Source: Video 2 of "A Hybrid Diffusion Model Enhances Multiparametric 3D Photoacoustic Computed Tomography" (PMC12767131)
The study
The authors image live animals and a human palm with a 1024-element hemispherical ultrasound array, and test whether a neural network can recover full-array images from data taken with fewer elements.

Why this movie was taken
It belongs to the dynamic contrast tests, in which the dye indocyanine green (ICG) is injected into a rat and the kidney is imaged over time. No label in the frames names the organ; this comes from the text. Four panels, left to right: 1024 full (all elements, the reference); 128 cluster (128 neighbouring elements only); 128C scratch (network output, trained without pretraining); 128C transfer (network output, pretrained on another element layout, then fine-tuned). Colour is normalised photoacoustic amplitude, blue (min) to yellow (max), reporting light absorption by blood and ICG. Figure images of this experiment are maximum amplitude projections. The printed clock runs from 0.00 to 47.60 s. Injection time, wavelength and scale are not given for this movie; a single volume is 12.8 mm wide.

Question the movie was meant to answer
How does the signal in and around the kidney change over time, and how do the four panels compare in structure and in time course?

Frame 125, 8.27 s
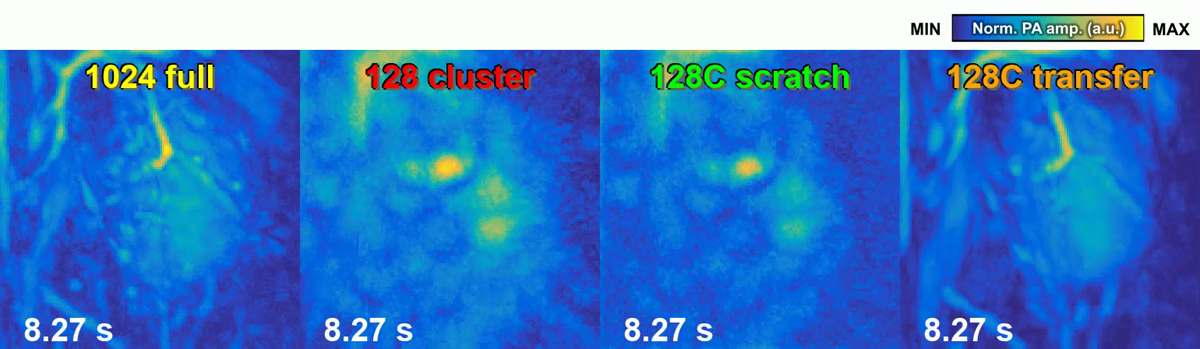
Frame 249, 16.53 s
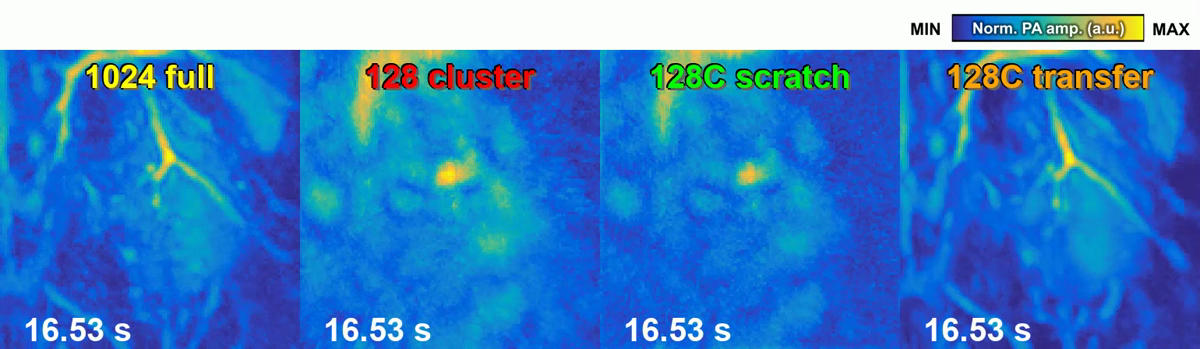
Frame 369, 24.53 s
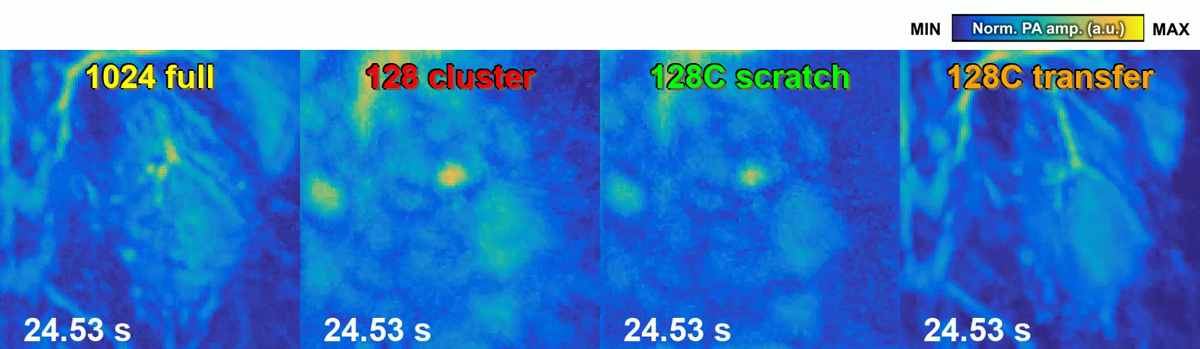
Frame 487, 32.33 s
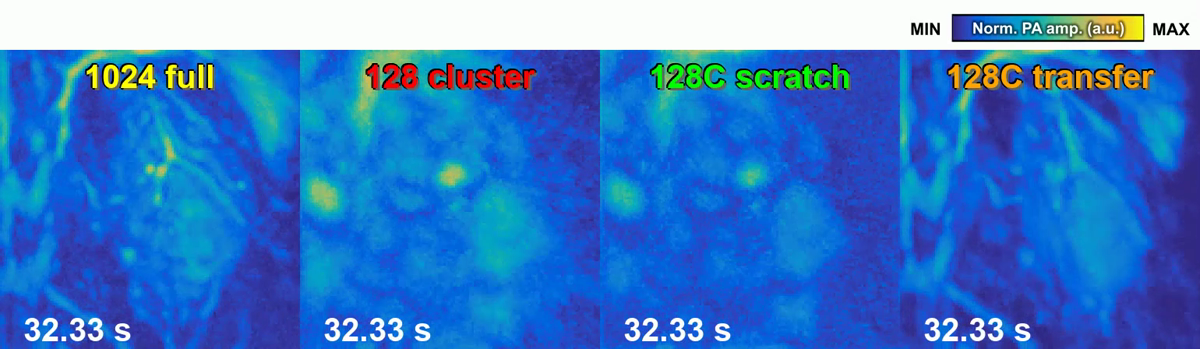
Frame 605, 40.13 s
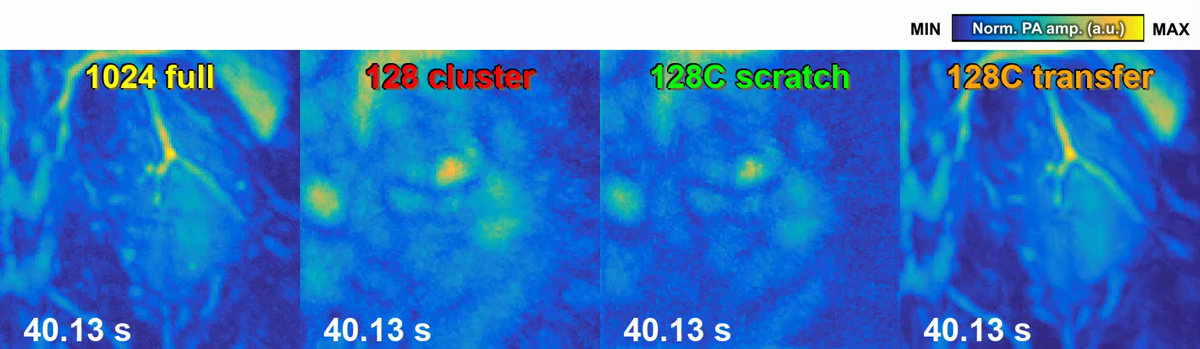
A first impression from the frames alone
Some apparent errors of the pretrained output may be motion blur in the reference, with the sparse data catching a different instant of the same movement. Frames: at 12.27 s the full-array fork breaks into ghosted speckle while the transfer output draws a sharp trunk on a displaced kidney. At 25.80 and 43.47 s the full panel keeps a strong fork but the transfer fork is weak. In these frames the raw cluster sides with the transfer output: a compact fork spot without its tail, and a kidney tending to one merged oval instead of two patches, as at 24.53 s. Knowledge: many 1024-element systems read elements in groups over several laser shots, so a full volume can mix motion phases while a neighbouring subset may come from fewer shots; the background does not say how this array is read. Inference: dips the notes call exaggerated or added by the network may be the true instantaneous position, so the full array would not be ground truth in moving frames and sparse detection could be more motion-robust.

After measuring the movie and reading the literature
Breathing blurs the reference scan, not only AI
In one rat, breaths shift the kidney clearly in images from a small group of sensors but only partly, with smearing, in the 1024-sensor reference image, which fits a reference built from four laser flashes, so some apparent AI position errors lie in the reference, while part of the fading of the vessel is a genuine error of the AI or its limited view.

Limits first: this is one rat, at display level, with no per-shot data, no phantom and no motionless control movie. The displacement is seen; the cause is inferred from the hardware description.

The kidney moves with a regular cycle, taken to be breathing. In the named frames the description holds, though only weakly for the cluster at 40.67 and 43.47 s. The transfer panel takes its movement from the raw 128-element data (index correlation 0.98, against 0.71 with the full array).

Across 35 events the kidney shifts at least 2 pixels in 34 of 35 for the 128 cluster, 32 for the 256 cluster, 34 for each transfer output, and only 20 for the full array, whose shift is smaller than the 128 transfer's in 33 of 35 and whose shape match drops below 0.95 in 32. In 12 full-only events, no sparse image shifts that far. Motion seen in full but not cluster occurs in 33 of 324 frames and the reverse in none; at a low cut-off ten weak reverse cases appear.

Videos 2 and 5 share one acquisition and in places keep alternate frames, so they can be interleaved. Of 20 breaths, the full array is disturbed first in 11, in the same volume in 7, after the cluster in none, and alone in 2. This fits an early-shot cluster inside a four-shot volume. A lingering full disturbance one or two volumes later is not explained.

The Methods give the means: 4:1 multiplexing, 5 Hz full, 20 Hz cluster. The predecessor paper states that full-view data carry a four-pulse motion artefact, naming heartbeat. So the mechanism is known, and the respiratory kidney case is the small addition. The source text does not discuss it; Figure 5b does not mark it.

The stronger claim, that the faded fork is the true instantaneous state, is largely not supported. The fork falls 25% in the 128 transfer but 11% in the 256 transfer and 12% in full; 128 is clearly deeper in 31 of 35. The 128 transfer also overshoots sideways, and it is not sharper than full by gradient. The kidney's downward shift is therefore real, while much of the fading is limited view or network. No full volume is purely displaced, so true fork brightness is unmeasured, and so is any effect on PSNR or SSIM.

Decisive test: reconstruct each shot separately and rescore breath-free volumes alone.

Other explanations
1. The network or limited view adds the dip: partly true (about 0.8 as a contributor). 128 transfer fork falls 25% on average, 256 transfer 11%, full 12%; 128 is over 5 points deeper than 256 in 31 of 35 (p = 2e-7), 256 vs full p = 0.71. Three pre-injection events: 128 transfer -43 to -49%, 256 transfer -31 to -37%, full -4 to -28%. 128 transfer also shifts sideways more than 256 transfer (2.4 vs 0.9 px, p = 2e-6) and over 1 px more than its own 128 cluster in 12 of 35: a position error of the output. It does not explain shifts in the raw clusters or full-only events.
2. Cluster too noisy to see the motion (0.07): full-only events include the strongest (F 7-8, C about 1). Low-threshold cluster-only frames (10) show the counts depend on cut-off near noise.
3. Laser energy jitter (0.03): a directional shift in 34 of 35 is not a gain change.
4. Video compression or panel time offset (0.04): full panels of both movies agree (index correlation 0.9998 over same-parity frames), and a whole-frame offset would give cluster-only events as often as full-only.
5. Cluster spans several shots (0.07): predecessor says neighbouring elements are read together, but order was not seen.

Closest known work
PMC9811490 (DL-PACT; opened), nearest: same group, array and laser type, kidney ICG. It states that full-view data have an inherent motion artefact because 1024 elements need four laser pulses, that absolute heart ground truth needs more channels or a faster laser, and uses full view "as references, not as ground truths" at 20 Hz. Same mechanism. Different: it names heartbeat, says respiration artefacts were removed in post-processing, and in the passages read does not compare breath frames. Left as new: the measured respiratory case in this movie, its order, and the split between shared shift and 128-only fading.
PMC5974565 (opened for passages only): faster frames turn breathing from intraframe blur into interframe motion; general principle, no multiplexed reference.
PMC10327245, PMC10798269: abstracts only, not opened; related.

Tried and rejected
- Lag correlation on the main movie alone: symmetric, dominated by a 3-frame period since only every second frame is kept; replaced by interleaving with Video 5.
- Heart Video 3: full and cluster do not match at zero lag (0.26 sharpness, -0.35 deviation), so they cannot be paired.
- Brain Video 1 as control: sO2 changes dominate the index; quiet kidney frames used instead.
- Gradient sharpness: no difference between full and 128 transfer.
- Raw cluster residual pattern correlation: no higher in events than quiet.
- Times after about 24.5 s computed in a check differ from the printed clock by one or two frames; rows there labelled 40.67 and 43.47 were neighbouring frames; corrected in a check.
- docx images could not be opened.

